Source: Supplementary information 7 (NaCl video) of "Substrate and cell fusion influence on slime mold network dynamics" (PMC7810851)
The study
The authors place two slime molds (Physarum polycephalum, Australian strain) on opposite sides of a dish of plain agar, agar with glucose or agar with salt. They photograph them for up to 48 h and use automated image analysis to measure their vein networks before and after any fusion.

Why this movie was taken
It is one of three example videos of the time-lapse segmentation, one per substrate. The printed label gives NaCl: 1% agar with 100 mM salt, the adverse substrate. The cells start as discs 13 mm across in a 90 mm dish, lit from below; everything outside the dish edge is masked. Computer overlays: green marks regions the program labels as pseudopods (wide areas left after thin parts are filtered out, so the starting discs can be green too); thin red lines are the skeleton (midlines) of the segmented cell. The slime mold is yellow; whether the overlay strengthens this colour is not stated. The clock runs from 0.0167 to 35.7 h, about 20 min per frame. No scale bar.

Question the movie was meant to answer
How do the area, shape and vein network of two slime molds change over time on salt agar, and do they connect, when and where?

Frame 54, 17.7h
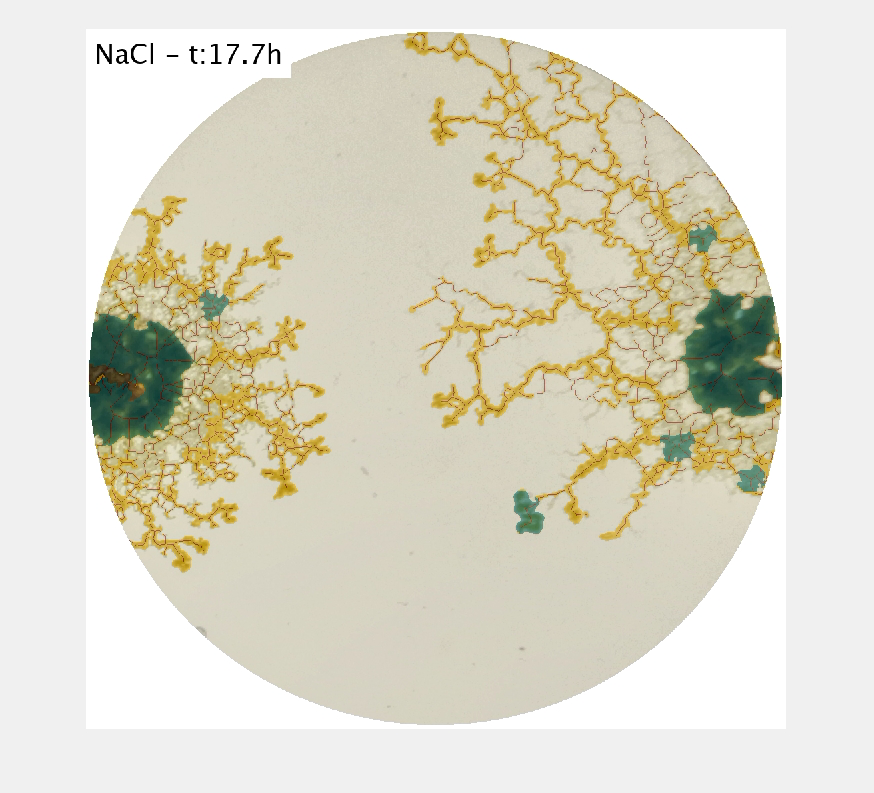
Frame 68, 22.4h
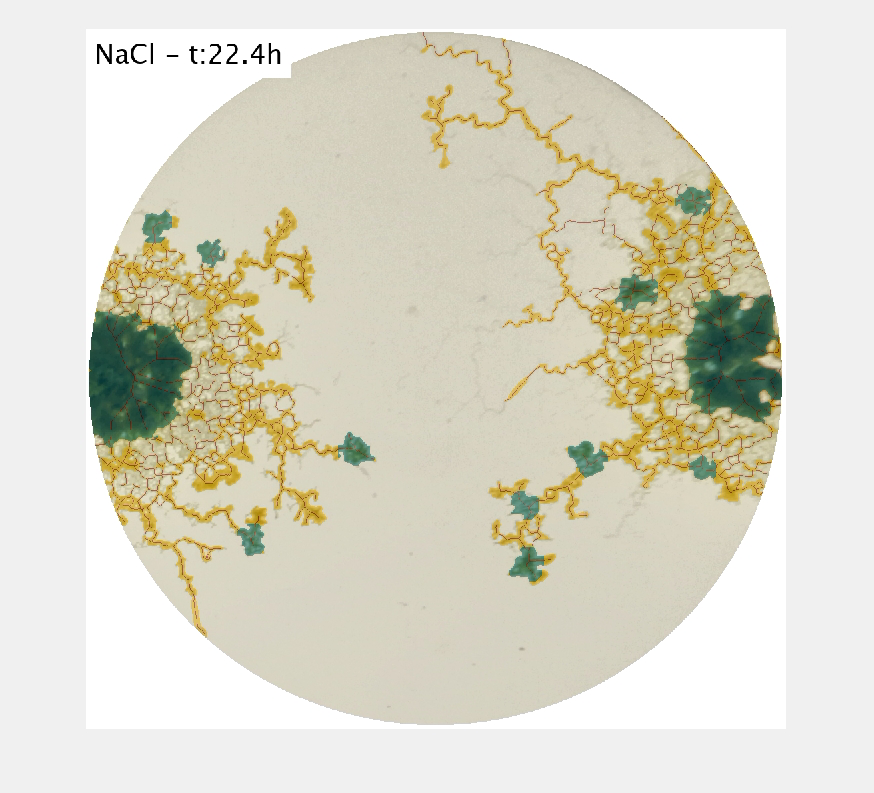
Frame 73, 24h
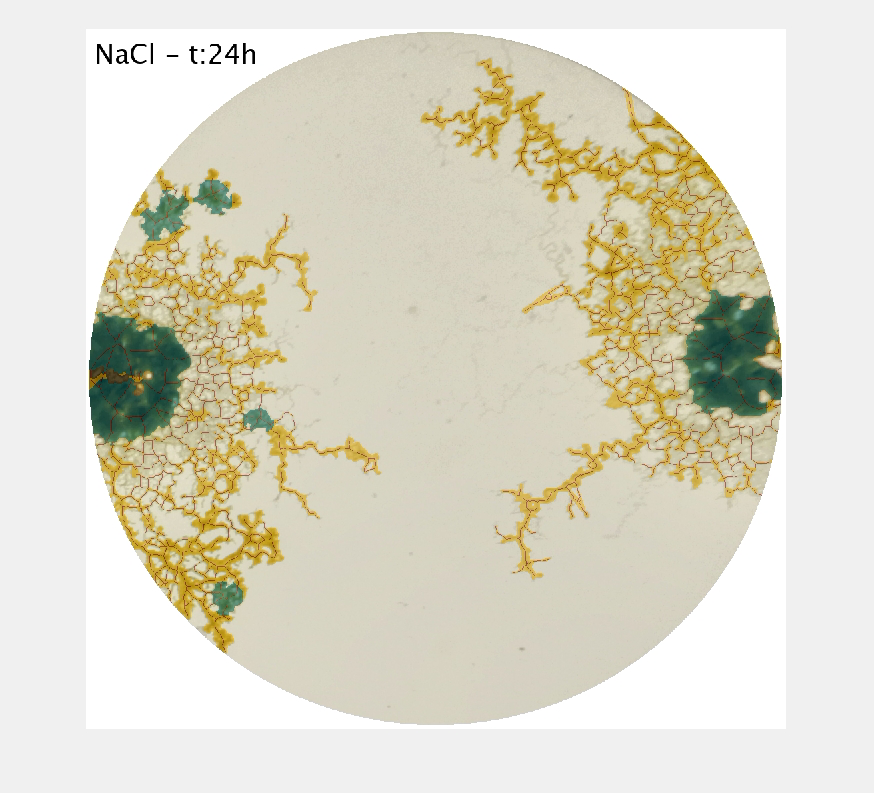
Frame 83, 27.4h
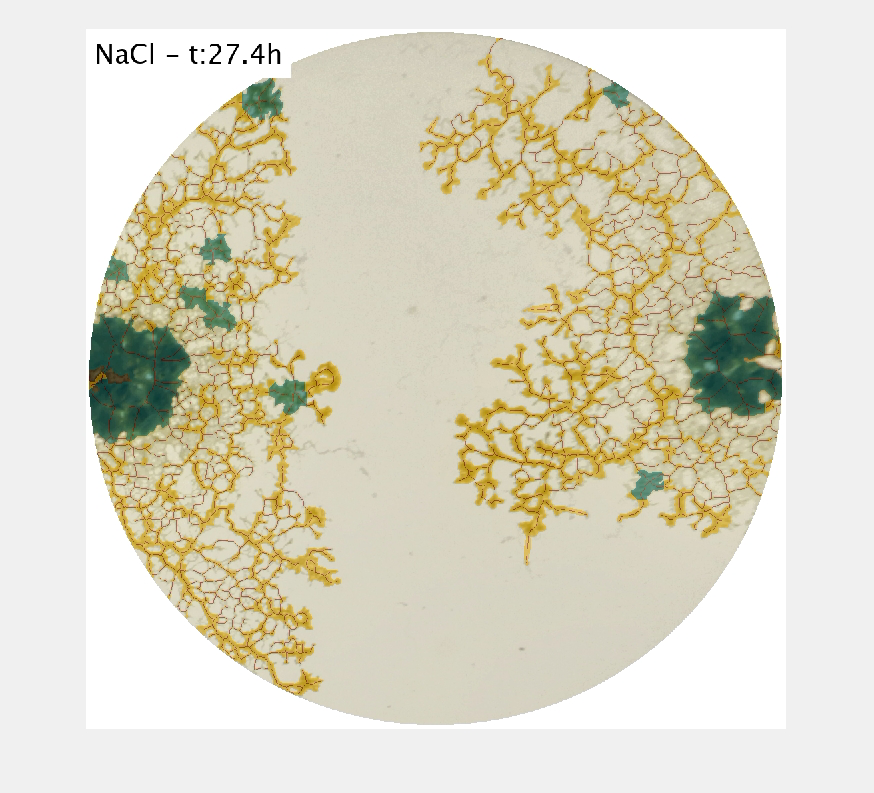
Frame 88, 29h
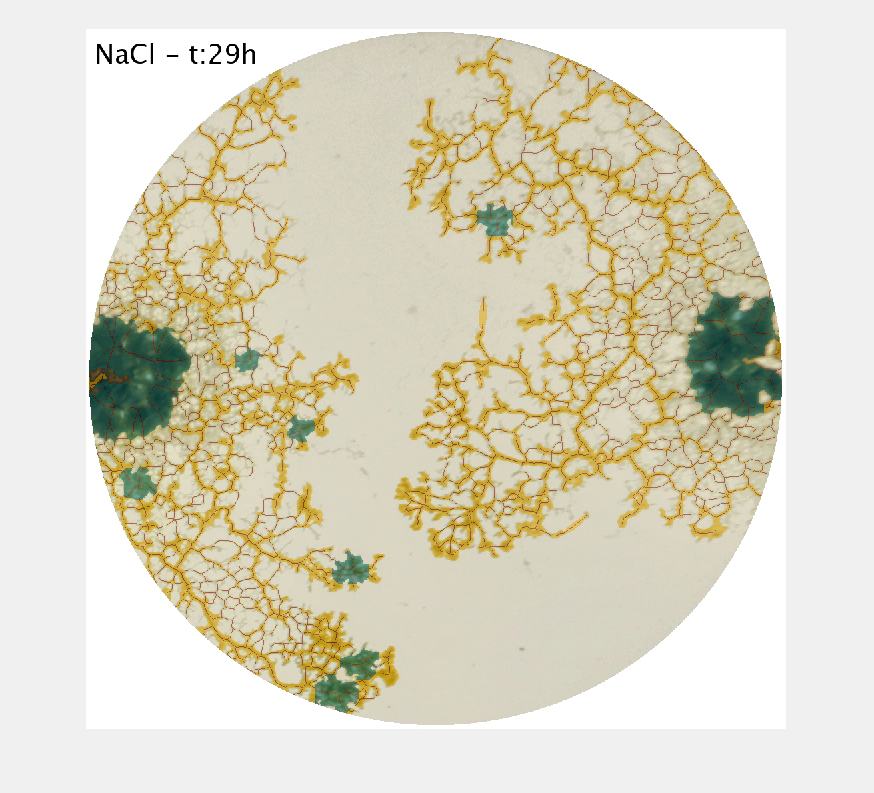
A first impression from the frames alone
Two unconnected cells switch from sparse branching and withdrawal to dense expansion within about two hours of each other. Seen: around 20-22 h both cells thin some of their long facing branches. Between about 22.4 and 24.7 h both start pushing dense, thick-branched networks along the wall, with no contact. Their first wave had become long, sparse trees, most clearly in the right-hand cell, whereas the second covers ground more evenly. Inference: this could be a shared environmental cue, a common starvation or salt-habituation clock, a diffusing signal, or coincidence. The two cells started exploring at different speeds, so similar timing here is not simply a shared lag.

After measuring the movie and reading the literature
Two slime molds stall, then regrow, untouched
In one dish of salty agar, two slime molds that had not touched both stopped spreading at about 17 hours and began growing again after about 21 hours, but only one clearly became denser and they entered fresh ground about 3.6 hours apart, so a shared cause cannot be told from a known stop-and-start habit with a common start.

The decisive test, whether separate cells on salt turn together more often than chance, cannot be run: there is one salt movie with two cells. A second test went against the first reader: only 1 of 2 cells became denser than before. The right cell's fill rises from about 0.33 to 0.45 and its mesh gap halves by 25 h; the left only regains its earlier fill of about 0.42.

What is seen is a stall and restart in 2 of 2 cells without contact. Smoothed area peaks at 17.0 h in both and bottoms at 21.0 h on the left and 20.7 h on the right. This agreement counts against my preferred reading and I have lowered its probability. After the trough they diverge. The left cell enters fresh agar at 22.3-22.9 h, mostly along the wall; the right not until 25.9-26.5 h. The right cell draws its facing branches in from 43 to 25 mm; the left does not withdraw its own before restarting. Zero-lag correlation of gain is weak (r=0.30, p=0.14), that of new ground nominally significant but based on very few independent shifts, and a 4 h delay of the right cell fits better.

At the restart both cells used old ground more than was available at their margins (0.90 against 0.67; 0.59 against 0.41), an excess that is gone or small by 26-28.7 h. This matches the group's earlier single-cell study on 100 mM NaCl, which reports cyclic area, pulsatile exploration and preference for mucus-covered ground. Since those cells were alone, pulsing needs no partner. I therefore prefer independent cycles with a common start (about 60%). In this movie, however, each cell shows one cycle before contact, so repetition rests on the earlier paper, and mucus protection is untested.

A common clock since plating (20%) and a room event (12%) remain. Light shows no step and conditions were controlled, but temperature is invisible. The glucose network also changes at 22.7-24 h, after its cells had fused. A signal between cells (5%) has nothing specific for it. The other movies cannot decide: their cells meet before the window.

The source paper cites the alternation, but the figures I opened plot first-passage times, area-based indices or post-fusion measures. New is a single dish with near-matching turning points; replicate turning times would settle it.

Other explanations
(1) Common clock since plating (salt habituation, starvation): about 20%. For: near-equal peaks and troughs in cells of different size and speed; published average area of single salt cells still fluctuates, which may mean some alignment to time since plating (inference; its figure was not seen). Against: 3.6 h stagger in new ground; right cell changes gradually from about 18-20 h. It overlaps with the best explanation.
(2) Shared room event: about 12%. For: same peaks and troughs. Against: Methods give dark, 25 C, 80% humidity; no brightness step. Temperature is invisible and whether the three filmed dishes ran together is not stated, so it is not excluded. Glucose branchiness falls 0.34 to 0.20 at 22.7-24.0 h, near the salt switch in clock time, which slightly favours it; control does not drop then (0.21 to 0.23).
(3) Diffusing signal between cells: about 5%. For: left leads, right follows by hours. Against: growth was not toward the partner at first; single cells pulse too. No barrier or single-cell dish to test it.
(4) Segmentation or overlay artefact for the stall: under 3%; visible by eye and stable to settings. For 'denser' in the left cell the measures disagree (branchiness falls, fill does not).
Synchrony tests (8-27 h): gain r=0.30, circular-shift p=0.14; net r=0.27, p=0.10; loss r=-0.22, p=0.92; new ground r=0.39, p=0.00, nominally in favour of synchrony but from very few independent shifts. In the 10-26 h lag scan new ground is 0.08 at lag 0 and 0.66 with right delayed 4 h; gain 0.00 and 0.67.

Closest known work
PMC6817824 (opened): nearest. Same group, same strain supplier, 100 mM NaCl. Same: cyclic area, refinement then secondary growth, preference for old ground on salt. Differs: one cell per 14.5 cm dish, cellulose agar, 35 h, contour and area rather than mesh. Left as new: only that 2 unconnected cells in 1 dish had peaks and troughs within 0.3 h, with new ground 3.6 h apart, and that 1 of 2 went from open trees to close mesh.
PMC7810851 (source, opened): slower expansion and pruning on salt; not this transition.
PMC11528663 (opened by keyword): starvation and epinephrine over 24 h; no salt or pairs in the passages read.
PMC11879620 and PMC8789834 (not opened; abstract openings only): MgCl2 slows expansion; dense mesh then refinement. Leads only.

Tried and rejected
A check returned nothing and was redone as a check. Saturated-pixel area missed thin veins. Circular-shift correlation is underpowered: one switch per cell. My earlier statement that both cells became denser was dropped after the fill and mesh-gap test. My earlier use of the old-ground share alone was replaced by comparison with ground available. Area peaks after contact (left 31.7 h; right 29.0 and 34.4 h) were not counted as further cycles, as those at 29 h and later lie at or after contact. Control and glucose could not serve as pre-contact controls at 17-25 h. Searches for inter-cell signals or long cycles found nothing closer.

